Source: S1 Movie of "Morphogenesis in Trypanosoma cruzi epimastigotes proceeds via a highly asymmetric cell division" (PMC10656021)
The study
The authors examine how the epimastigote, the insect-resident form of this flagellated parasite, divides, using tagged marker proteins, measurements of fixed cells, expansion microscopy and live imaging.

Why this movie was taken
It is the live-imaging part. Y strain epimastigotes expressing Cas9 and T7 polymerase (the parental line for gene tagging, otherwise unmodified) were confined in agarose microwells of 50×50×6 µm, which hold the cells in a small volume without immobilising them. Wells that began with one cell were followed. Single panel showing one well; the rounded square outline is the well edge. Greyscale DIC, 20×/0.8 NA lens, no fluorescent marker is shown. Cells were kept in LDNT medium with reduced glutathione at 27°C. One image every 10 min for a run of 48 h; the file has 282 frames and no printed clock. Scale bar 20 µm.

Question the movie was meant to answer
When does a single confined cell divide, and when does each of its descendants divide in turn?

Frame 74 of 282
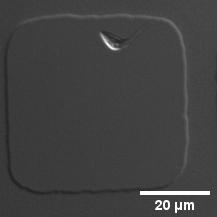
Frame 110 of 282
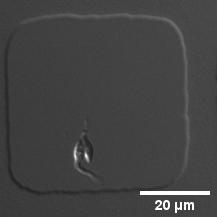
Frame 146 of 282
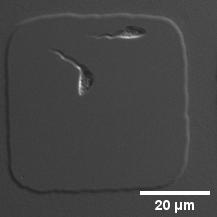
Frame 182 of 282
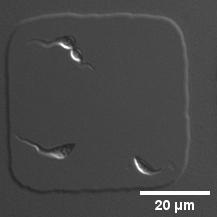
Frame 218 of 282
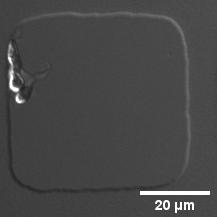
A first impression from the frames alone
A long-flagellum, stout sister and a short-flagellum, slender sister may persist for hours, and the stout one may divide first. Seen: in sampled images at frames 113, 129, 137, 145 and 153 one daughter carries a clearly longer free flagellum (very roughly twice the other's). At 145, 146 and 153 the longer one usually goes with the thicker body. At frame 153 the thick cell is rounded, ten minutes before the notes record a two-lobed cell. Inference: the sisters may be distinguishable after all, contrary to the notes. The heir of the longer, probably old flagellum would then be the one that divides about four hours before its sister. The short flagellum would be a new one that keeps growing after separation. Focus, foreshortening and loss of identity between images limit this.

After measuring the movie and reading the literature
Stout sister is probably just the one dividing
In one pair of sister parasites, only 1 of 26 cleanly measured frames (4 of 30 when tilted or folded cells are included) shows a length gap as large as the first reader described, and the stout sister looks like the one that widens before dividing; which sister inherited the old flagellum cannot be read from this movie.

First, what cannot be tested. Which daughter inherited the old flagellum needs a label or unbroken tracking; here there is neither, the cells cross the well between 10-minute frames, and there is no second movie. Everything below concerns one pair of sisters.

A Trypanosoma cruzi epimastigote gives one daughter the old flagellum and the other a shorter new one. The first reader proposed that the sisters stay recognisable for hours, stout with a long flagellum and slender with a short one, and that the stout one divides first.

I looked at every frame from 112 to 187 and at 88-159 enlarged. The impression is in the images at 113, 129 and 153, but at 129 and 153 the short-looking cell is tilted or folded, and at 145 the flagella are about equal.

Free flagellum length could not be measured reliably, so I measured total contour length in 26 clean frames between 108 and 155. A difference of 1.3-fold or more, about what a doubled free flagellum would give, appears in 1 of 26 frames, or 4 of 30 with the tilted and folded cells restored. Sisters differ by a median factor of 1.08, as do shuffled cells (1.09-1.10; p=0.79 and 0.89). This is evidence against a lasting 1.35-fold difference; a difference of 1.2-fold could be missed (power 0.68, and lower in the early window).

Against me: in frames 108-130 the longer cell is also the larger in 11 of 12 clean frames, or 14 of 15 with restored ones. The two measures are not independent, but a modest early difference may be real. In frames 131-155 the link is at chance (8 of 14). At frame 91 the sisters were clearly unequal.

Stoutness is seen in 6 of 8 measured frames at 141-155 and is slight at 145 and 148. By shape it leads to the cell that is two-lobed at 154-156 and divided by 159. That cell is the longer in only 4 of 9 frames. The paper measures widening before division in fixed cells (Fig 4H; S3), so stoutness most likely marks cell-cycle stage.

The paper uses this well as Fig 9A and plots the lag without assigning heirs; Fig 10 says the daughters become indistinguishable after the new-flagellum daughter grows. In T. brucei, with a labelled flagellum, the old-flagellum daughter divides first in 80% of cases, by 75 min on average (PMC8797261).

Verdict: a true impression in selected frames, not a persistent long/short pair at the size claimed. A small early difference and the identity of the first divider stay open.

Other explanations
1. Persistent long-flagellum stout sister through to 153 that divides first (about 10%). Needs a stable length difference and identity. For: 11 of 12 early frames. Against: late frames at chance (8 of 14), wide cell longer in only 4 of 9.
2. Small residual length difference, 20% or less, mainly before about frame 130 (about 35%, can coexist with the best explanation). For: 11 of 12 (14 of 15) early frames longer=larger; low early power. Against: pair ratios do not exceed shuffled ones (p=0.59 clean, 0.18 with excluded frames).
3. All apparent length differences after 108 are tilt, curl or wall contact (about 40%). For: checks. Against: the early size link.
4. The new-flagellum heir divides first (about 20%). Not excluded here. Against: only one such case (6%) in T. brucei.

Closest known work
Nearest: PMC10656021 (source, opened): same movie, birth asymmetry, unequal division times, widening before division. It does not assign heirs or measure live sister morphology.
PMC8797261 (opened, passages): T. brucei in microwells with a labelled old flagellum; the old-flagellum daughter divides first in 80% of cases, the two together in 13%, the new-flagellum daughter in one case (6%); mean gap 75 min. Same question, another species, with the label missing here.
PMC6771564 (opened, passages): procyclic T. brucei daughters differ, the new-flagellum daughter starting shorter and remodelling early in G1; no bimodal length distribution later, and no difference in G1 duration.
Left as new: only frame-by-frame live lengths of one T. cruzi sister pair, consistent with the model in Fig 10.

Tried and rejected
Automatic free-flagellum length: rejected, the body boundary jumps because the mask takes in the thick proximal flagellum. Total contour length used instead.
Frames 115, 118, 120, 129 and 153 were left out of the main length test for wall contact, folding or tilt. This removes strong apparent differences, so it was re-run with 118, 120, 129 and 153 restored; frame 115 has only one usable trace. Overall result unchanged, early window weaker for my reading (p=0.18, 14 of 15).
Body-area ratio: no larger than shuffled (1.24 and 1.30; p=0.33 and 0.40). Width ratio: p=0.18 early and 0.07 late.
Three-cell area control after frame 160: noisy, two frames missegmented, not relied on, so the positive control is frame 91 plus simulation.
The zero shifts in a check were wrong (frames 1-3 are visibly displaced by several px or more); a check, without the scale bar, replaces them. No duplicate frames. A check failed. Tracing identity from birth to division was not possible.

